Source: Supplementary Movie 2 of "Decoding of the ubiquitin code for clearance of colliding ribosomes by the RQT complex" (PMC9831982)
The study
The authors work on the yeast RQT complex, made of the RNA helicase Slh1 and the accessory proteins Cue3 and Rqt4, which acts on collided ribosomes. They combine biochemistry with high-speed atomic force microscopy (HS-AFM) of the purified proteins.

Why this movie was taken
It shows Slh1 alone, before the accessory proteins are added. Slh1 from budding yeast was laid on mica and scanned in buffer (no ATP is listed) at room temperature. There are no cells and no fluorescent markers: in this kind of image, colour conventionally reports height, with brighter meaning taller above the dark mica. The authors sorted Slh1 particles into two main shapes, Class1 and Class2; the supplementary list gives this movie as a Class2 particle, though the title card says only "Slh1". Slh1 contains two RecA-like helicase cassettes. It is a single panel, opening with a title card; frame rate 10 fps (0.1 s per frame), clock in seconds at top left. No scale bar is visible in the frames supplied. Arrows or labels may have been added by the authors.

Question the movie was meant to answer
What shape and height profile does a single Slh1 molecule have in this class, and does any of it change over time?

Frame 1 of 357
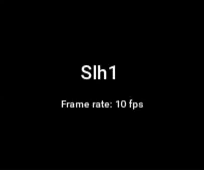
Slh1 is the motor of the yeast RQT complex, a large Ski2-like RNA helicase with two RecA-like cassettes in tandem on one chain. In related helicases such as Brr2, each cassette pairs two RecA domains with winged-helix and Sec63-type domains around an RNA channel. Other work indicates that when ribosomes collide and Hel2 ubiquitinates uS10, Cue3 and Rqt4 help RQT recognise the ubiquitin chains. Slh1 then uses ATP, probably by pulling on the mRNA, to destabilise the leading ribosome and split its subunits.

Here Slh1 is studied without its partners, ribosomes, RNA or listed ATP. The experiment asks what shape a single adsorbed molecule takes, and whether its parts keep a fixed height and arrangement. At 0.1 s per image, the tip can follow slow rearrangements between domains, while faster fluctuations would blur. Any movement would most simply be thermal flexing or shifting on the mica, which can itself hold or flatten domains, rather than an ATP-driven stroke. Two lobes might be expected if the cassettes lie side by side, but that is a guess.

This frame is only the title card naming Slh1, so no molecule is visible yet and its conformation is still unknown.

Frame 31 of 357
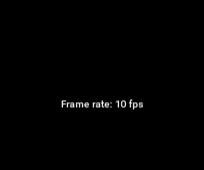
Slh1 has not come into view yet: the movie is still on its opening card, where only the frame-rate line remains after the protein's name has dropped away. The dark field here is card background, not bare mica, so it says nothing about whether a molecule is adsorbed, how tall it stands or whether its cassettes move. The shape and dynamics of Slh1 therefore remain open until the first scanned image appears.

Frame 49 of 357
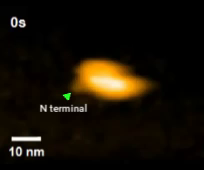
A single Slh1 molecule now lies on the mica as a compact, elongated body, with most of its mass probably in the folded helicase core. It measures roughly 25–30 nm by 14 nm against the 10 nm bar, though tip width inflates these figures. A tall ridge runs along the middle, flanked by a lower shoulder on one side and a tapering end. The two cassettes are not resolved as separate lobes, so this view gives no support to my earlier side-by-side guess; they may pack closely, overlap or be blurred together by the tip.

The authors' arrow assigns the N terminus to a low, faint flank at the other end. The region before the first cassette is probably a thinner, perhaps flexible extension that lies flat on the surface or moves faster than the scan. Height alone cannot identify a terminus. The clock reads 0 s, so this is a starting conformation, with no motion shown yet.

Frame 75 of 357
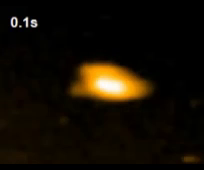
Slh1 keeps its compact overall form across this first real time step, since the 0 s image was held and the clock has advanced only 0.1 s, but its surface relief differs slightly. The tallest part of the core becomes higher and a little broader, while its length at a fixed height changes by only about 1 nm and the tapering end reaches just as far. The whole outline sits about 1 nm to one side of its 0 s position. Domains at the top of the helicase core may have flexed upward, or the whole molecule may have rocked on the mica; with no ATP listed, thermal motion is the simplest driver. One pair of scans cannot exclude tip or line-to-line noise.

The flank marked as N-terminal now stands out as a small, low knob, separated from the shoulder by a notch. It probably holds some folded mass on a mobile connection, which weakens my earlier picture of a merely thin extension. The two cassettes remain unresolved.

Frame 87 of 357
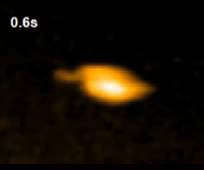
Slh1's N-terminal region is moving on a flexible connection while the helicase core stays put. The low knob of 0.1 s gives way by 0.2 s to a thin arm projecting from a different part of that end. The arm is short and faint from 0.3 to 0.5 s, then at 0.6 s reaches about 9 nm as a narrow neck with a slightly thicker tip. I assume this is the same segment the authors marked.

Its position and length change from scan to scan without a steady direction, which fits thermal swinging of a tethered segment that sometimes rests on the mica. Some motion is probably faster than 0.1 s, so each outline may catch it only partway through. The knob and the thin extension I treated as alternatives are probably one structure: a small folded or compacted piece on a flexible linker.

The core keeps its tapered shape and single tall peak, and its slight relief changes come and go, so the peak shortening I noted earlier is probably just such a fluctuation.

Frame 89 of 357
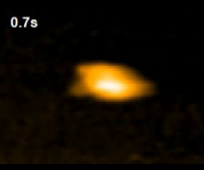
Slh1's presumed N-terminal arm has swung and drawn in against the helicase core within about one scan. The narrow neck that reached about 9 nm at 0.6 s is gone at 0.7 s. In its place, a low, broad wedge sits at the opposite corner of the same end of the core, projecting only about 4–5 nm. If this is the same segment, its tip moved roughly 8 nm, which a short tether can easily do by thermal motion, so no ATP-driven step is needed.

The wedge's faint edge runs back toward the corner where the arm emerged, so the linker may still be rooted there and folded along the end of the core. Alternatively, the arm lifted off the mica or moved too fast to trace, and the wedge is a different low part of the protein.

The core keeps its tapered outline and single off-centre peak, so the large rearrangement is confined to this end.

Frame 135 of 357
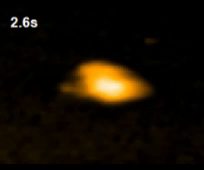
Slh1's presumed N-terminal segment keeps switching between reaching out over the mica and lying close to the helicase core, so the drawing-in at 0.7 s was reversible. By 1 s it again forms a thin arm of about 9 nm, and at 1.3 s it lies nearer the corner where the wedge sat. From 1.6 to 2.2 s, seven scans in a row, no arm is seen beyond a slight corner or bulge, and that end of the core looks squarer, as if the segment had packed against it. By 2.3 s it is out near the ridge, at 2.4 and 2.5 s it reaches about 9 nm on the shoulder side, and at 2.6 s it is a 7 nm arm in the middle.

This irregular traffic fits a small folded piece on a flexible tether, driven by heat and caught briefly by the mica or the core. The long quiet spell suggests that the drawn-in state can outlast single scans, whereas the extended arm changes place almost every 0.1 s. The arm's apparent base shifts too, so my earlier suggestion of a fixed root corner is doubtful.

The core holds its tapered form. At 1.6 and 1.8 s a notch sets the shoulder apart from the ridge, hinting at separate domains, but a scan-line offset could do the same.

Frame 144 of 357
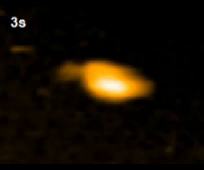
Slh1's presumed N-terminal segment is sweeping across the whole end of the helicase core, and at 3 s one scan catches it as a broad lobe that shows more of its bulk. It is a thin arm of about 8 nm at 2.7 s, a short stub at 2.8 s and a low projection at one corner at 2.9 s. By 3 s it lies at the opposite corner, its tip roughly 9 nm away after a single scan. There it forms a low lobe about 8–9 nm long and 5–6 nm wide, broader than the earlier arm, which supports a small folded piece on a flexible tether. The thin arm I described may partly be that piece caught in only a few scan lines. The reversals still fit thermal motion with brief sticking to mica or core.

The core keeps its place and tall peak. At 2.8 s a cleft again separates shoulder from ridge, now toward the tapering end, and it is gone by 2.9 s. This modestly strengthens the idea of separate domains, but a scan-line artefact remains possible.

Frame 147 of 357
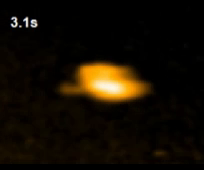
Slh1's presumed N-terminal segment has left the corner where it lay at 3 s and now projects from the opposite side of the same end of the helicase core, next to the tall ridge. Its tip moved about 6 nm in one scan, but its reach stays similar, about 7–8 nm, as expected if a short tether limits how far heat can carry a small folded piece. The broad lobe therefore lasted only one time step.

The segment is narrow again, about 4 nm across. It probably has not unfolded and refolded in 0.1 s; more likely it turned, or was caught in fewer scan lines as it moved.

The core stays in place and keeps its peak. Its vacated corner looks squarer, and a slight step sets the shoulder apart from the ridge toward the tapering end, near the cleft seen at 2.8 s. That could reflect small domain flexing, but scan-line offset remains possible.

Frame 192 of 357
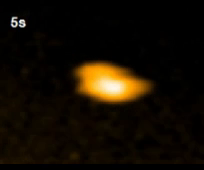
Slh1's presumed N-terminal segment roams the whole end of the helicase core for about 1.5 s and then stays drawn in. It projects beside the ridge at 3.1 s, toward the shoulder at 3.2 s, in the middle at 3.3 s and beside the ridge again at 3.4 s, so it returns to that place rather than resting there. It lies toward the shoulder at 3.6 s and beside the ridge from 3.7 to 4 s. None is seen at 4.3 s. At 4.4 s a low spot stands some 10 nm beyond the core's end, joined by only a faint trace; this may be the piece at full stretch, though streaks also occur on bare mica. At 4.5 s a broad lobe lies below the ridge-side corner, by 4.6 s a thin arm is out, and at 4.7 s a faint patch lies nearer the shoulder. From 4.8 to 5 s only short corners remain, so it may have packed onto the core, lifted off the mica or outrun the tip.

At 3.7 and 4.2 s the segment looks split into stripes, as if it moved between successive scan lines. Its breadth may therefore partly be motion, so the wide lobe at 3 s is weaker evidence for a folded piece than I said.

The core keeps its place and tall peak. Its tapering end is drawn out into a thin spike by 1–2 nm at 4 s and less clearly at 4.6 s, which could be brief flexing or a scan-line artefact.

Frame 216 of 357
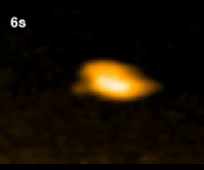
Slh1's presumed N-terminal segment re-emerges from its hidden state, and for most of this second it favours the ridge side and middle of the helicase core's end. It is still drawn in at 5.1 and 5.2 s, so no arm has been seen for five scans. By 5.3 s it reaches about 7 nm over the mica beside the tall ridge, and it stays out through 5.7 s. By 5.8 s only a faint stub remains. At 5.9 s it appears twice, as a thin stroke of about 9 nm beside the ridge and a fainter separate patch toward the shoulder, most simply one segment that moved while the scan passed. At 6 s it is a low projection of about 4–5 nm. The segment often returns to the ridge side, perhaps because mica or core holds it weakly or because its linker leaves the core nearby. Thermal motion remains sufficient.

Within the core, the step between shoulder and ridge toward the tapering end deepens at 5.3 and 5.5 s but is weak at 5.2 s, so it varies from scan to scan around a standing feature of the outline. That favours a real relief boundary, but its fluctuations could be flexing or scan-line offsets. The shoulder is at its tallest at 5.2 s, for one scan only.

At 6 s the whole molecule lies about 1.5 nm toward its tapering end, a joint movement that is not a change of shape.

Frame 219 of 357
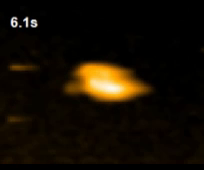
Slh1 shifts by about 2.5 nm as one unit between 6 and 6.1 s, with the helicase core, its tall peak, the tapering end and the presumed N-terminal segment all displaced in nearly the same direction. Such joint movement is not a rearrangement between domains: the molecule either slipped on the mica or was offset by stage drift or a tip disturbance. At 6 s the molecule already stood about 1.5 nm off its usual place, and this jump carries it back and about 1 nm past it, so an offset of the stage or scan is at least as likely as a slip. Its orientation is unchanged. Two single-line streaks on bare mica suggest the scan was disturbed and should not be read as shed protein.

Relative to the core, the segment stays beside the ridge with a rounder tip, which fits its frequent return to that side. Within the core, the step between shoulder and ridge is visible toward the tapering end, and the shoulder shows a faint height maximum of its own. This modestly favours distinct domains, but a disturbed scan makes it weak evidence, and it does not identify the two cassettes.

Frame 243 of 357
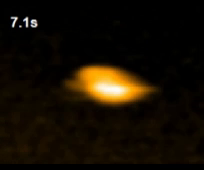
Slh1's presumed N-terminal segment remains mobile but again favours the ridge side and middle of the helicase core's end; no arm is seen on the shoulder side in this second. It is drawn in at 6.4 and 6.5 s, leaving only a low rim, and by 6.6 s is a thin arm of about 6 nm with a fainter trace to roughly 9 nm. That trace may mean the linker can extend further, or that the tip caught the arm in motion. The arm is a broad wedge by 6.7 s. At 6.8 s no arm is joined to the core, but a faint spot lies some 6–7 nm off that end. A stub is left at 6.9 s, and the segment is out again at 7 and 7.1 s, nearer the middle. A weak patch remains at its former site, probably from movement during the scan. Repeated return to the ridge side fits thermal motion with weak holding there.

The core is back at its usual place by 6.2 s and, apart from about 1 nm at 6.3 s, stays there until 7 s. The jump between 6 and 6.1 s was therefore a brief excursion, more easily explained by a scan or stage offset than by a lasting slip. The shoulder's step fades by 7.1 s, and its own height maximum is lost. The tapering end again forms a thin point, at 6.9 and 7.1 s, so that spike was not unique to 4 s.

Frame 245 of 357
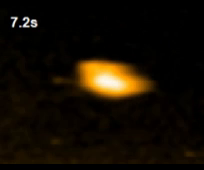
Slh1's presumed N-terminal segment appears to stretch away from the helicase core between 7.1 and 7.2 s. The short, broad projection becomes a very faint strand ending in a small low spot about 9 nm out, some 3 nm further than before, while its direction from the core hardly changes. This resembles a small folded piece on a thin, extended linker, as I have been proposing. However, streaks of similar size and brightness lie on bare mica in the same scan, so the spot could be noise. The segment may instead have packed against the core, whose end looks squarer, as it did when no arm was seen from 1.6 to 2 s.

The core moves about 2 nm as a unit without clear rotation, again consistent with slipping on the mica or a stage offset. Its tapering end becomes blunter and loses its thin point within one scan, so that spike is a brief fluctuation or scan effect. The tall ridge persists, giving no sign of the cassettes separating.

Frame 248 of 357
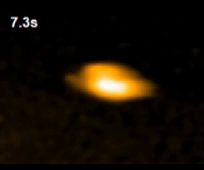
Slh1's presumed N-terminal segment is again a low, tapering arm by 7.3 s, reaching about 6 nm from the middle of the helicase core's end and joined to it by a broad base. The faint far spot of 7.2 s has vanished along with the similar streaks on bare mica. Its vanishing does not settle what it was, because the segment itself rarely keeps one position for two scans and faint separate spots also stood off this end at 4.4, 5.9 and 6.8 s. The core's end loses its square corner as the arm appears, which fits a segment that had packed against the core and then swung out, although retraction from an extended state is not excluded. Either move needs only thermal motion.

The core shifts by about 1.5 nm back toward its usual place, less than in earlier jumps, and keeps its tall ridge. The step between shoulder and ridge is visible toward the tapering end, but it lines up with an abrupt, straight edge along the ridge, as if the molecule moved between scan lines. Changes in that step are therefore weak evidence for domains flexing.

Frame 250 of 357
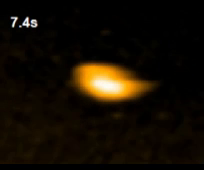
Slh1's presumed N-terminal segment has withdrawn within one scan, most simply by packing against the helicase core. The 6 nm arm of 7.3 s is gone by 7.4 s, leaving only a barely visible trace, and that end of the core is now full and rounded. The fuller outline modestly favours packing, though a segment lifted off the mica or swinging too fast for the tip would also vanish.

The ridge and shoulder shift about 1.5 nm toward the end where the arm was, but the opposite, tapering end hardly follows. It narrows to a thin point that stays within about 0.5 nm of where it was, some 1 nm further from the ridge than before, so this is not a purely rigid slip. That end may flex or be held by the mica while the rest moves. However, the point shares its straight edge with the recurring step beside the shoulder, so movement between scan lines could produce both. The tall ridge persists, and the cassettes remain unresolved.

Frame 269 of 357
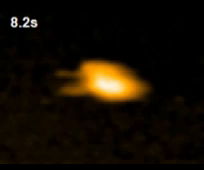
Slh1's presumed N-terminal segment is exploring the whole end of the helicase core again, so the withdrawal at 7.4 s was brief. It is a broad, low patch at 7.5 s, a stub at 7.6 s and a thin arm beside the ridge at 7.7 s. By 7.9 s that arm is gone and the opposite, shoulder-side corner juts out, standing taller than the free arm, as if the segment had packed there. The shoulder itself could also have flexed. A stub and a separate faint spot at 8 s give way to no arm at all at 8.1 s.

At 8.2 s two thin arms, roughly 7–8 nm long and 5 nm apart, project together. Most simply, as at 5.9 s, one segment was caught twice as it moved between scan lines, faster than the 0.1 s scan; the tip crosses lines 5 nm apart within a fraction of that time. A loop or a second flexible segment remains possible.

The core keeps its tall ridge. Its thin point blunts, returns at 8 s and blunts again, so it gives little evidence that this end was held at 7.4 s.

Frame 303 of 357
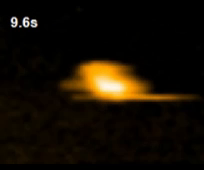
Slh1's presumed N-terminal segment reaches out on the shoulder side, crosses the end of the helicase core and then briefly merges with it. A single arm of about 9 nm lies toward the shoulder side at 8.3, 8.4 and 8.6 s. Between them, at 8.5 s, a thin arm of about 10 nm leaves the shoulder corner while a low wedge shows at the ridge corner. The segment is a wedge beside the ridge from 8.7 to 8.9 s and an arm there from 9 to 9.2 s. The pair of 8.2 s thus gives way to one arm but partly returns at 8.5 s, so one segment caught twice remains the simplest reading without being proved.

At 9.3 s no free arm remains and the shoulder-side corner bulges, as at 7.9 s. This repeated pairing favours the segment packing there over its merely moving too fast to trace, although shoulder flexing remains possible. At 9.5 s the segment stretches to about 11 nm, its longest reach so far as an arm joined to the core, with a thick outer part, and by 9.6 s it is about 7 nm, consistent with weak, reversible, heat-driven contact.

The long line crossing the core's edge at 9.6 s runs some 15 nm past the tapering end within a narrow band of scan lines, so it is probably tip disturbance, not an unfolded chain. The core keeps its peak, and the shoulder's step comes and goes.

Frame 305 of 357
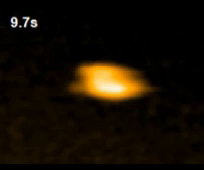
Slh1's helicase core changes its surface relief between 9.6 and 9.7 s while its overall form and the position of its tall peak hardly change. The height that was concentrated in the ridge now also runs up into the shoulder, as a bent tall band along the side nearest the presumed N-terminal segment. Domains there may have flexed upward, or the molecule may have rocked slightly on the mica; recovery from the disturbed scan could also contribute.

The segment is still partly out, its tip only about 2–3 nm closer to the core, so full packing of the segment is not needed for the shoulder to look taller. That slightly weakens my use of the corner bulges at 7.9 and 9.3 s as evidence for packing.

The long line is gone within one scan and the core is intact, supporting tip disturbance over an unfolded chain. The shoulder's step has smoothed, and a faint point returns at the tapering end, both within earlier fluctuations.

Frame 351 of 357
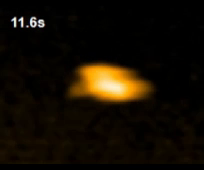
Slh1's presumed N-terminal segment is most often on the ridge side of the helicase core, but it still crosses over and withdraws. At 9.8 s it swings to the shoulder corner as a thin arm of about 11 nm. By 9.9 and 10 s it is a wedge beside the ridge, and at 10.1 s projections stand at both corners, as if it moved during the scan. It is out beside the ridge at 10.3 s, absent at 10.4 s, and out there again at 10.5 and 10.6 s at about 8 nm. After a striped patch in the middle at 10.7 s and another empty scan at 10.8 s, it keeps to the ridge side from 10.9 to 11.3 s, broken into strokes at 11.2 s. It is drawn in at 11.4 s and by 11.6 s is a wedge of about 5 nm. Frequent return to one side, with escapes lasting a scan or two, fits thermal motion of a short tether with weak holding by mica or a nearby linker exit, rather than a stable contact.

Within the core, the tall bent band of 9.7 s persists in part at 9.8 s and fades by 9.9–10.3 s, so it was a passing fluctuation. The step between shoulder and ridge is somewhat deeper than usual in nearly every scan from 11 to 11.5 s. Its standing position favours a real relief boundary, but does not identify the cassettes. Over nearly 12 s, Slh1 keeps a stable core with one mobile end.

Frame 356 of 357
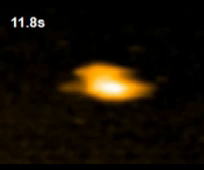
Slh1's presumed N-terminal segment extends again from the ridge side of the helicase core, going from a wedge of about 5 nm at 11.6 s to about 7 nm at 11.7 s and a thin, faint arm of about 8 nm by 11.8 s. It shifts only 1–2 nm toward the shoulder, one more visit to the side it most often takes, and thermal motion on a short tether still suffices.

At 11.8 s the shoulder-side corner also stands out as a narrow point, some 3 nm past the notch that parts it from the arm but only about 1 nm beyond the corner's usual reach. With the arm free at the same time, my use of the corner bulges at 7.9 and 9.3 s as signs of packing is weaker: the shoulder may flex slightly on its own, or one segment crossing between scan lines could appear in both places.

The core keeps its tall peak. Its tapering end sharpens at 11.7 s and blunts again, and the step beside the shoulder is deep, both as before. Slh1 alone thus ends as it began, a persistent core with a mobile end and its two cassettes unresolved.

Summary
Slh1 is the RNA helicase motor of RQT, proposed to use ATP to pull on mRNA and so split the leading ribosome of a collision (PMC9938168). Here one molecule lies on mica without partners, ribosomes, RNA or listed ATP. From 0 to 11.8 s its helicase core stays compact, with one tall off-centre peak, a lower shoulder and a tapering end. A low segment at the other end, which the authors mark as N-terminal at 0 s, keeps moving. It reaches about 9 nm at 0.6 s, lies close to the core at 0.7 s, shows no arm from 1.6 to 2.2 s and from 4.8 to 5.2 s, and crosses to the opposite corner between 2.9 and 3 s. It appears doubled at 5.9, 8.2 and 10.1 s, probably because it moved during the scan, stretches to about 11 nm at 9.5 and 9.8 s, and is extended at 11.8 s. The whole molecule jumps about 2.5 nm between 6 and 6.1 s and is back in place by 6.2 s, more like a scan or stage offset than a slip. The irregular reversals fit thermal motion on a flexible tether, not an ATP-driven stroke.

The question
The movie answers this partly. Slh1 is a single compact, elongated body, roughly 28 nm by 14 nm including tip broadening. Its relative height runs from a tall off-centre peak through a lower shoulder to a tapering end, with a low flank at the N-terminal end (0, 0.7 and 6 s). Overall form and peak persist. Change over time is greatest just beyond this one end, where the flank extends, swings and vanishes (0.6–0.7, 2.9–3, 7.3–7.4, 9.8 and 11.8 s). Smaller changes affect the shoulder and ridge (9.6–9.7 s), but scan effects may contribute. Without a height scale, absolute heights are unknown. The cassettes are unresolved here, whereas the authors' Class1 particle and their Slh1ΔN particle each show two height maxima in the core, so Class2 may be another resting orientation. One molecule of each cannot establish that.

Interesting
First, the N-terminal segment alternates between reaching out and disappearing at the core. In the authors' Slh1ΔN movie no such low mobile flank is seen, apart from single-line streaks, so its identity is now fairly firm. In ribosome-bound Slh1, residues 1–217 were not modelled (PMC9938168). A fully disordered chain of that length would be expected to span about 19 nm on mica by a published scaling (PMC9776203), so a reach of 9–11 nm suggests partly folded or compact protein, unless some of it is hidden at the core. It could search for partners, since the N-terminal part of human ASCC3 binds the Cue3 homologue ASCC2 (PMC9938168), or restrain the helicase, as the N-terminal region of Brr2 folds back to do (PMC8220420); both roles are guesses for Slh1. I am unsure that it packs on the core. Imaging with Cue3 or Rqt4 and ATPase assays with and without the segment would test this.

Second, the segment favours the ridge side: of the 84 scans with a clear arm, about 50 have it there, 19 in the middle and 15 on the shoulder side. It returns often rather than staying, for its side in one scan barely predicts the next. This could mark its linker's exit or a weak contact on the core, or only mica sticking. My confidence is moderate to low. Position maps from many molecules, with altered salt, surface coating and scan direction, would separate these.

Third, a step between shoulder and ridge is a standing feature of the outline, and it and the shoulder's height vary (2.8, 5.2, 9.7 and 11–11.5 s). Domains, perhaps cassettes, may flex against each other. My confidence is low, because most changes last one scan and line offsets look similar. Rotated scans, single-cassette constructs and nucleotide analogues would help.

